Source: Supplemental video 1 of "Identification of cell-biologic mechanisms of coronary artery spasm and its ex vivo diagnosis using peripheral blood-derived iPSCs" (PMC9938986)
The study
The authors make induced pluripotent stem cells from the blood of people with vasospastic angina (coronary spasm in a provocation test) and of controls with a negative test, turn them into vascular smooth muscle cells, and compare how these respond to vasoactive drugs.

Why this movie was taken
It belongs to the calcium imaging of single cells. Cells carry the dye Fluo-4 (brighter when calcium rises), shown in false colour, presumably blue for low and red for high; no colour key is seen. Left: Normal Control; right: Vasospastic Angina. The stimulus is probably 250 µM carbachol, by the methods added by hand 20 s into confocal imaging (about 2 s per image, 10 min, 20x); the file does not name it. It looks like a slide recording, with the two clips possibly played in turn; the player bar, pointer marks and clock are not data, and the clock is not experimental time. No scale bar.

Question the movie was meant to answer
How does the calcium signal in each cell change over time after stimulation, and do the two cells differ?

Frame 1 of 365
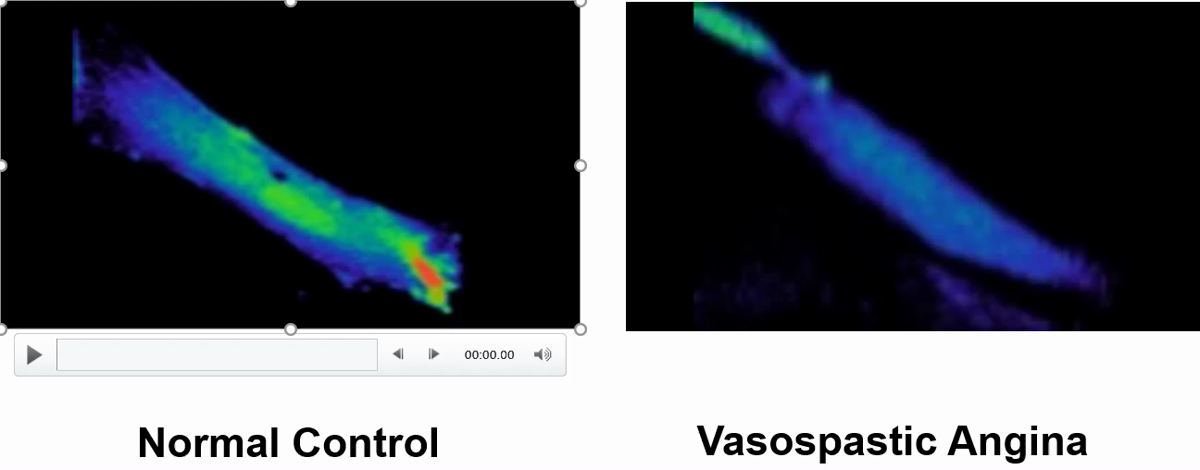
These are two vascular smooth muscle cells made from patients' stem cells, both spindle-shaped, as contractile cells tend to be. In such cells, carbachol normally acts on muscarinic receptors, mainly M3; Gq and phospholipase C then make IP3, which opens calcium channels in the sarcoplasmic reticulum. Calcium binds calmodulin, activates myosin light-chain kinase and drives contraction, until pumps return it to the store or expel it. With no endothelium shown to supply relaxing nitric oxide, the experiment probes the muscle's own response: whether calcium in the angina cell rises higher or stays up longer.

Both cells are probably at rest, before the drug, although the frame cannot confirm this. In the control cell, Fluo-4 is moderate along the body, stronger in a central oval that is probably the nucleus, and strongest at one tip, perhaps from local calcium release or simply from thicker cytoplasm. A small dye-free spot beside the oval is probably a vacuole or lipid droplet. The angina cell is dimmer and more even, while the neighbour touching its end is brighter. Fluo-4 reads a single wavelength, so loading and thickness also set brightness; the dimmer cell need not have lower resting calcium. Each cell's change from its own start is the safer measure.

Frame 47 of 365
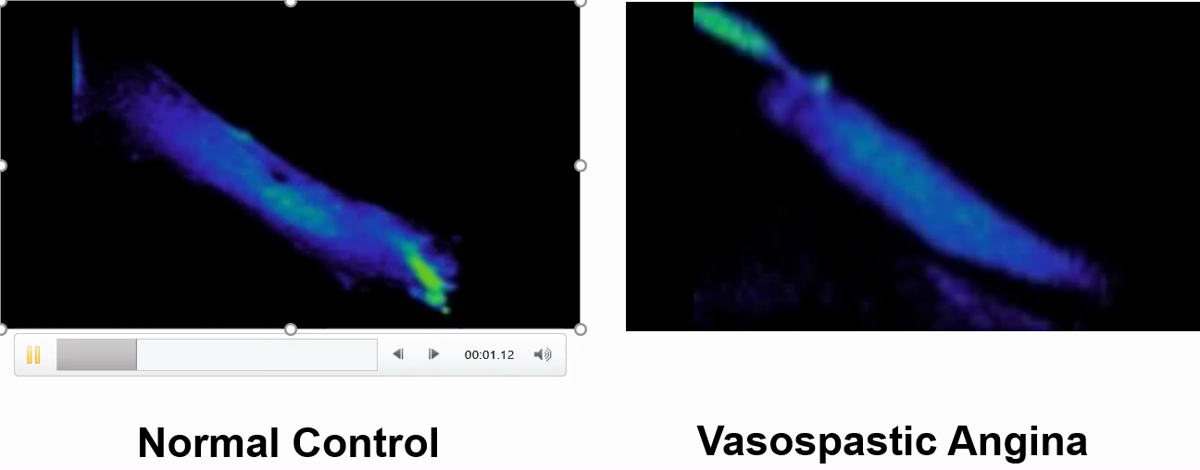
The control cell fires one calcium transient and clears it. Once its clip starts, Fluo-4 first falls for several images along the whole body, nucleus and tip, and then rises abruptly, within two images, until the nucleus and the bright tip reach the top of the scale. It then falls back through its starting level to well below it. A rise everywhere followed by rapid decay fits IP3-driven store release, probably triggered by carbachol, with SERCA then refilling the store and plasma-membrane pumps and Na⁺/Ca²⁺ exchange expelling calcium. The body is close to its peak one image before the nucleus, as expected if calcium enters the nucleus through its pores.

The fall before the rise cannot be recovery from this transient, so bleaching, dye loss or a focus shift was probably already under way; the later drop below the start is therefore poor evidence for strong extrusion. The tip rises and fades with the body, so thicker cytoplasm or more dye now seems likelier there than separate local release. The sliver of a neighbouring cell brightens several images later, while the main cell is already dimming, so it probably fires its own delayed transient. The cell does not clearly shorten; its faint edges simply drop out of view as it dims.

The angina cell and its neighbour do not change at all, probably because their clip is not yet playing, so this is not evidence of unresponsiveness.

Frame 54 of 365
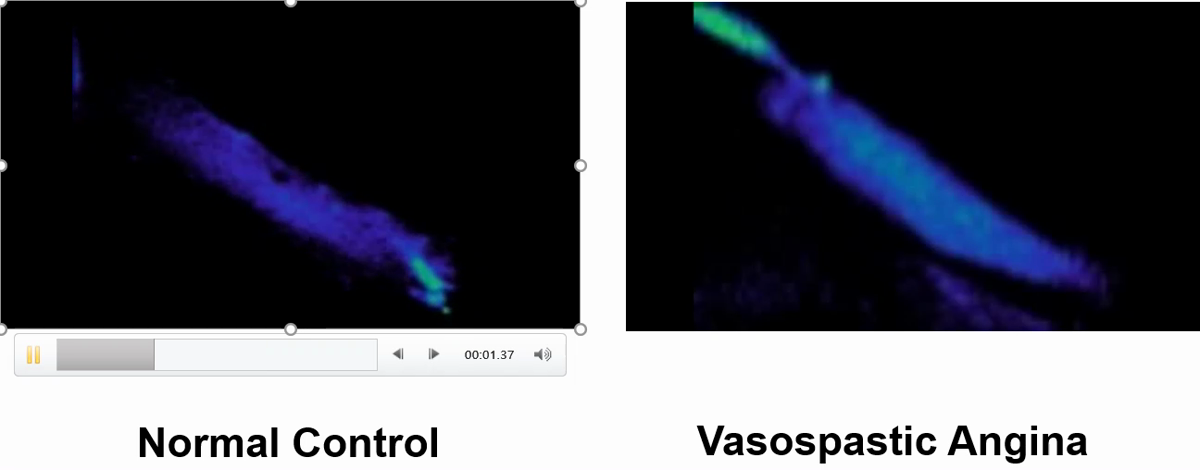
The control cell is still clearing calcium, with no second rise and no sustained plateau. Fluo-4 falls steadily along the whole body, so removal by SERCA and the plasma-membrane exporters is probably outpacing both store release and calcium entry. The nucleus fades almost into the surrounding cytoplasm, as expected if nuclear calcium drains back through the pores, although a proportional fall would also shrink the contrast. The tip dims too but stays brightest, which again favours thickness or dye content over separate release.

The sliver of a neighbouring cell fades as well. Both cells may be recovering from the same stimulus, but bleaching or dye loss would also dim them together. A large focus shift is less likely, because the vacuole-like spot stays sharp. The distance from that spot to the bright tip barely changes, so this part of the cell does not visibly shorten or relax.

The angina cell is unchanged, consistent with a clip not yet playing.

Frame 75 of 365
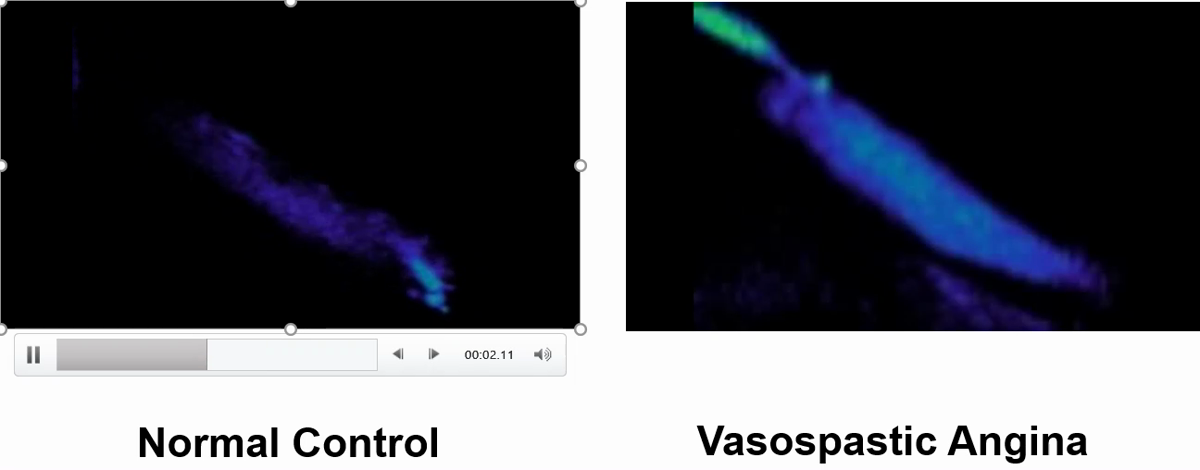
The control cell is settling toward a low calcium level, and its clearance is slowing. Fluo-4 in the body drops most at the start of this interval, then only creeps down. Slowing is expected as calcium falls: SERCA and the plasma-membrane exporters have less to bind, and their removal approaches balance with leak from the store and entry from outside. No second transient or oscillation appears, so there is no sign of renewed store release.

The nucleus can no longer be told from the cytoplasm, while the tip dims but stays brightest and in place. The far end fades from view rather than retracting, so this is not evidence of contraction.

The neighbour's sliver almost disappears too, which keeps bleaching or dye loss plausible for the slow late decline. The vacuole-like spot now blurs into its dim surroundings, so it no longer argues against a focus shift.

The angina cell remains unchanged, its clip probably still waiting to play.

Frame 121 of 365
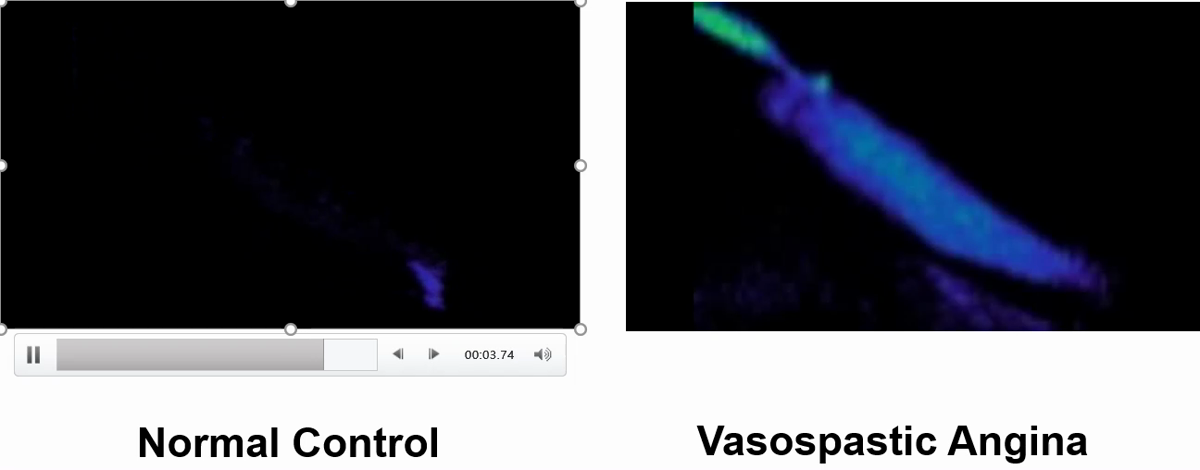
The control cell has lost nearly all its Fluo-4 signal and shows no second transient, so this recording holds one calcium rise without a sustained phase. The decline picks up again after the near-steady stretch: the body fades over roughly the first half of the interval, then stays just above the display's black level. Pumps approaching balance with leak would not by themselves produce such a renewed fall.

SERCA and the exporters probably brought calcium down after the peak, but they would normally restore a resting level, not drive calcium far below it. A cell this much dimmer than at its start has therefore probably also lost signal by bleaching, dye leak or a focus shift. The neighbour's sliver vanishes too, which fits such a shared loss, and the black cutoff exaggerates it.

The tip dims without moving and outlasts the body, as thicker or more dye-rich cytoplasm would. The body drops below detection, so contraction or relaxation can no longer be judged. The angina cell still shows no change, its clip probably not yet playing.

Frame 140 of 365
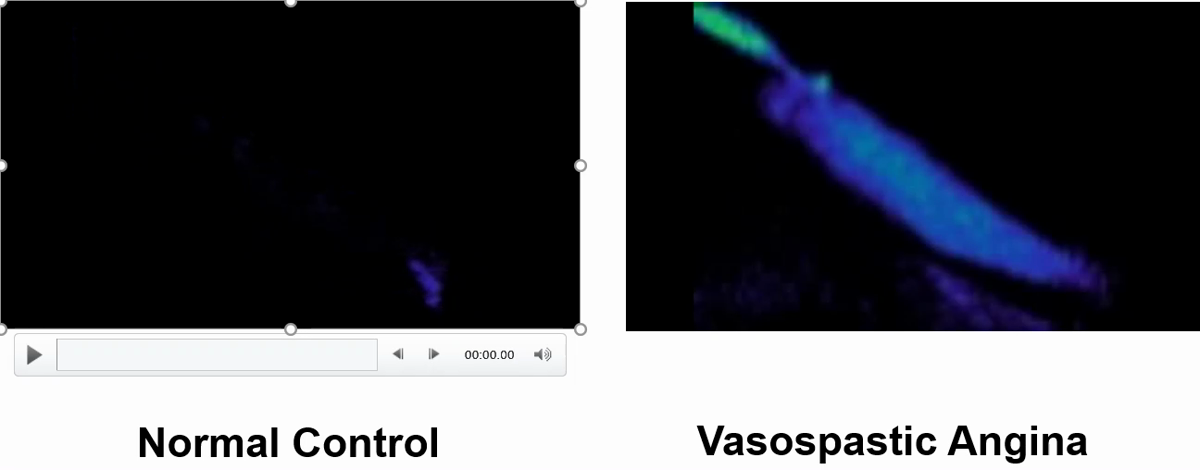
The control cell ends its record without a second calcium transient. Its tip, the only part still clearly above the display's black level, dims a little further and its visible patch shrinks, while the body keeps just a few barely detectable patches. A cell whose pumps had come into balance with calcium leak should hold a steady level, so this slow residual decline is probably at least partly bleaching or dye loss rather than further extrusion. Calcium in the body can no longer be judged, and small late release events there could be hidden below the cutoff.

The control clip has now finished, so any later stillness in this cell is not biology. Its usable result is one whole-cell rise and fall, with no visible oscillation or plateau, against which to compare the angina cell. That cell and its neighbour remain unchanged, consistent with a clip still waiting to play.

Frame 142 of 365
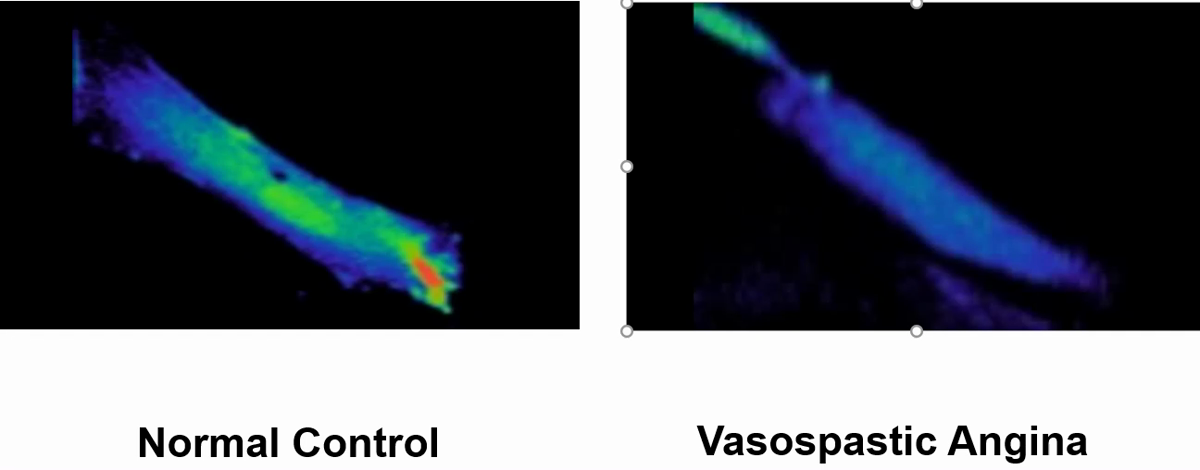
Neither cell shows a new calcium response here. The control cell seems to light up again, but Fluo-4 returns at once in its exact starting pattern, with the same nucleus, bright tip, vacuole-like spot and edges. Its clip has almost certainly reset to its first image, so this is not store release or a second transient.

The reset does put the starting state beside the end of the record, and the body has gone from moderate signal to almost none. That is hard to explain by a return to resting calcium alone, so it supports the earlier suspicion of bleaching, dye loss or a focus shift.

The angina cell keeps its shape and its brightness. Its clip is now selected and probably about to play. With its lower, more even starting Fluo-4, its response should be judged against this baseline, not the control cell's brightness.

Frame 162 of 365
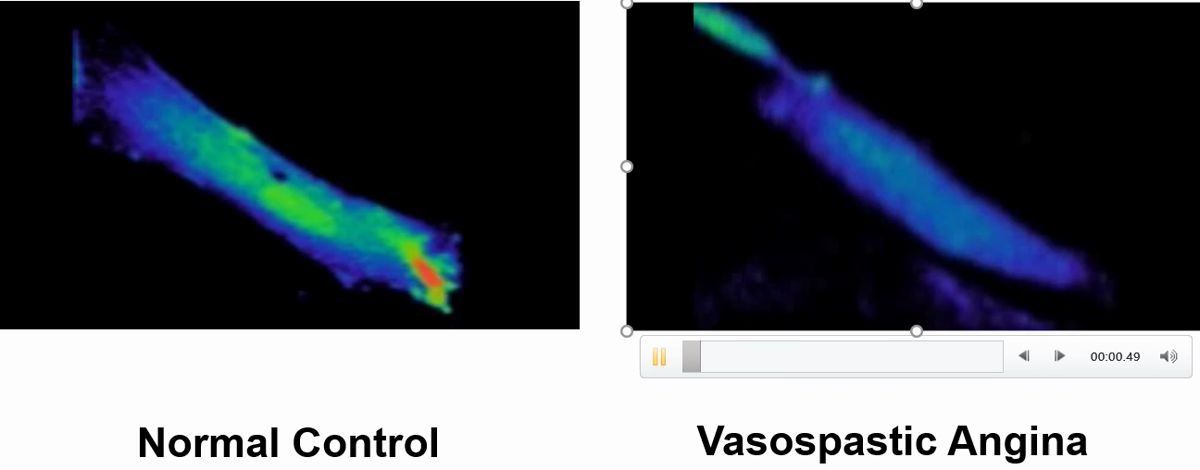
The angina cell holds a steady resting level as its record begins, with no calcium transient yet. Its clip is now running, which confirms that its earlier stillness was only a waiting clip and not a failure to respond. Fluo-4 stays low and fairly even along the body, and the brighter neighbour touching its end is steady too. This is probably the baseline before carbachol acts, with calcium leak into the cytoplasm balanced by SERCA and the plasma-membrane exporters. No oscillation or local release stands out from the flicker, so this short stretch gives no sign of spontaneous overactivity, though small events could be missed at about 2 s per image.

The tapered end looks slightly fainter and blunter, but its signal sits near the black cutoff while the body keeps its outline, so this is not evidence of contraction. The control cell is a still starting image and offers no simultaneous comparison.

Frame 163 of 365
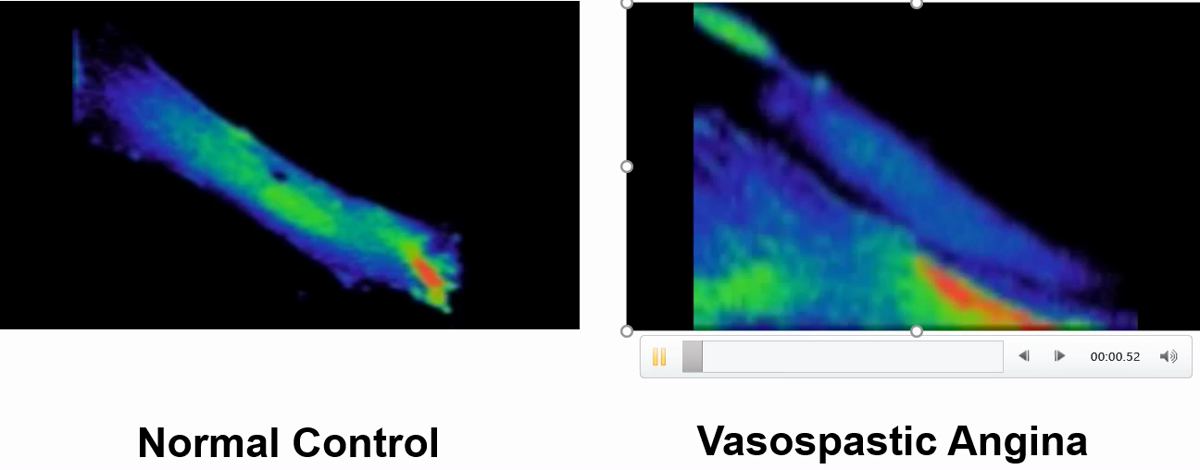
A large cell lying alongside the spindle-shaped angina cell fires a calcium transient. In the previous frame, Fluo-4 showed only faint specks and an edge patch there, so this cell was probably present at low calcium rather than moving in. Its visible body now lights up almost at once, reaching the top of the scale along the edge facing the spindle's tapered end, with a second bright area deeper inside. Carbachol-driven IP3 release from the store is the likely source. The bright edge could be stronger local release or thicker cytoplasm, and the jump between images hides where the rise began.

The neighbour at the spindle's end brightens slightly, by more than its earlier flicker, so it may just be starting to respond. The spindle itself does not rise, which argues against a general brightness change. Carbachol may reach it later, or it may need more IP3 before its store opens. No contraction is evident.

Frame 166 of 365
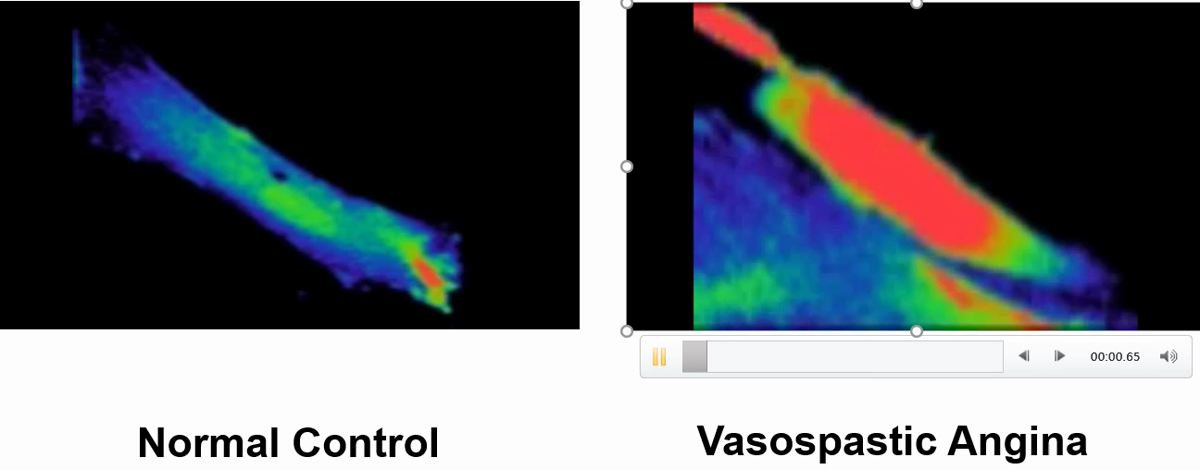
The spindle-shaped angina cell now fires a strong calcium transient, after its neighbours. The cell at its end goes first, its Fluo-4 reaching the top of the scale and the thin process between them brightening, while the spindle's body rises only modestly. In the next new image most of the spindle's body is already saturated, with its tapered end still behind. A small rise followed by a jump fits IP3 receptors opening a few at a time until released calcium recruits the rest, though at this sampling it could equally be one steep, continuous rise. There is no evidence of a pause: the spindle's brief hold at the modest level is the same image shown twice. The stagger could reflect carbachol arrival or cell sensitivity; spread through gap junctions from the end neighbour is possible but unproven.

The large cell is already dimming slightly, probably as clearance begins to outpace release. Saturation hides the spindle's true peak, and its fuller outline is probably faint edges rising above the cutoff, not contraction.

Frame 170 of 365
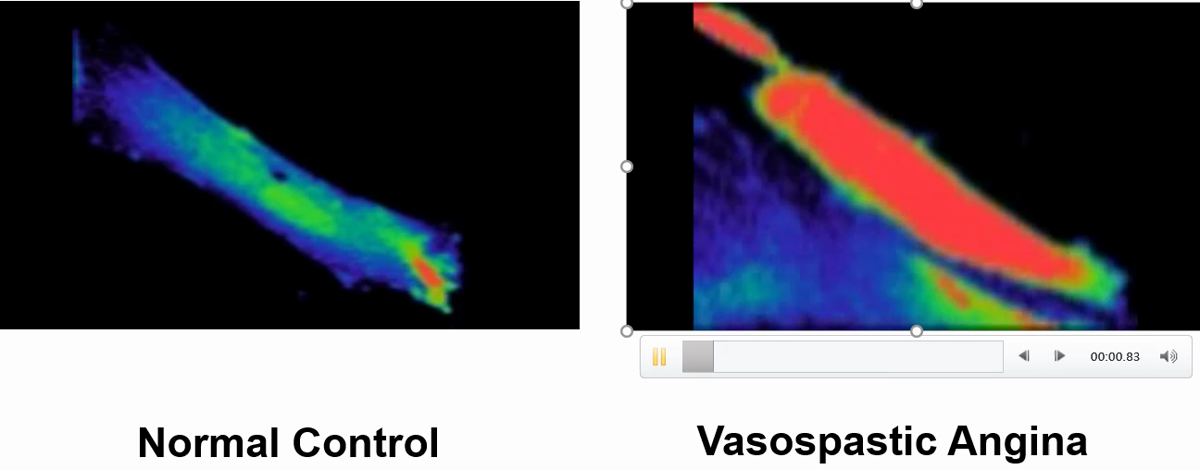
The spindle-shaped angina cell completes its calcium rise, and its signal then stays high. Mid-body, already saturated, is joined within one image by both ends, including the tapered one, as expected if calcium released by IP3 receptors recruits more release along the store. The end touching the neighbour lagged behind mid-body, which weakens the idea that the transient spread from that neighbour through gap junctions, though a thinner end would also saturate later.

Most of the spindle and its end neighbour then remain at the top of the scale, where a partial fall would be hidden. A faint less-saturated seam near the shared end may be the first sign of decline. Meanwhile the large cell dims steadily, its deeper bright area fading before its edge, so SERCA and the exporters are probably outpacing release there. This difference between cells in one dish argues against reading one spindle as the patient's phenotype. The spindle's ends stay in place, so no shortening is evident.

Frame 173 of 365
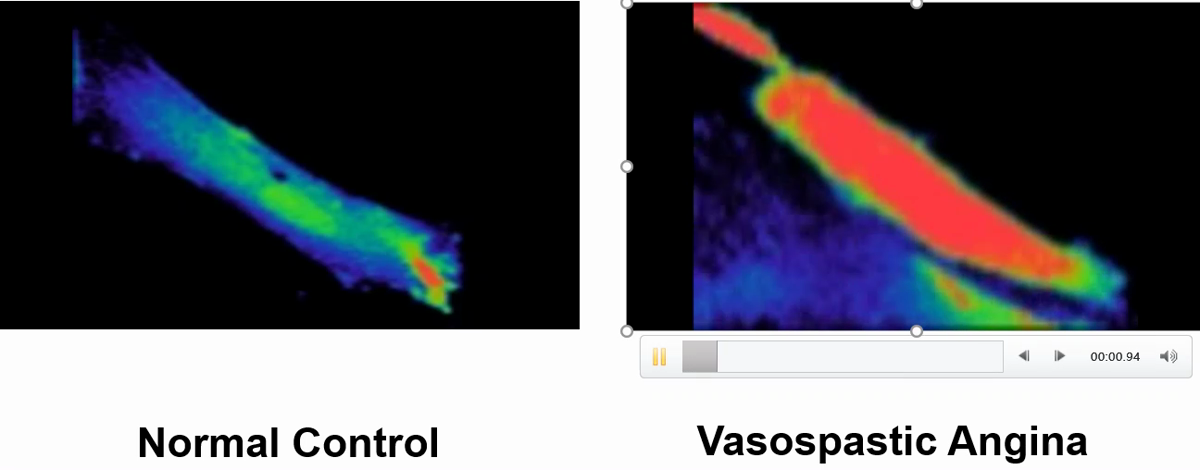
The spindle-shaped angina cell is probably just beginning to clear calcium, with SERCA and the plasma-membrane exporters starting to outpace release. Most of its body still saturates Fluo-4, but the less-saturated seam near the shared end widens over successive images, the saturated area inside that end shrinks, and the tapered end begins to drop from the top of the scale. This strengthens the earlier hint of decline. The ends may clear first because they have more membrane for their volume, or may simply be thinner and so leave saturation sooner. Mid-body could be falling too, unseen, so its hold is not proof of a plateau.

The large cell keeps dimming, its thin region sinking toward the cutoff and its deeper bright area nearly merging with its surroundings. Its edge beside the spindle fades more slowly in appearance, which favours thicker or dye-rich cytoplasm over continuing local release. The end neighbour stays largely saturated, and no cell visibly shortens.

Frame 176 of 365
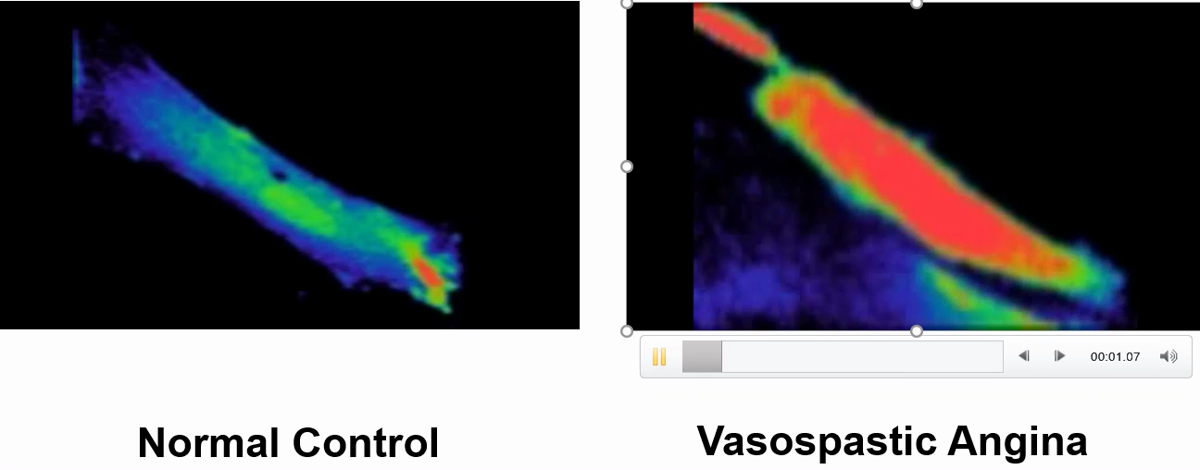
The spindle-shaped angina cell is slowly clearing calcium, and the decline now looks cell-wide rather than confined to its ends. Fluo-4 drops out of saturation step by step: the seam near the shared end widens, leaving a shrinking saturated island beyond it, the tapered end falls further, and the flank facing the large cell starts to lose saturation too. Retreat from the thin margins inward is what a roughly even fall would look like in a cell thickest along its middle. This favours thickness over faster extrusion at the ends, though mid-body still saturates and its true course stays hidden.

The large cell is further along. Its thin region sinks toward the cutoff, and its edge beside the spindle loses its last near-maximal streak, so SERCA and the exporters probably outpace release there too, which further weakens the case for continuing local release. The end neighbour remains mostly saturated. The spindle's outline stays in place, so no contraction is evident.

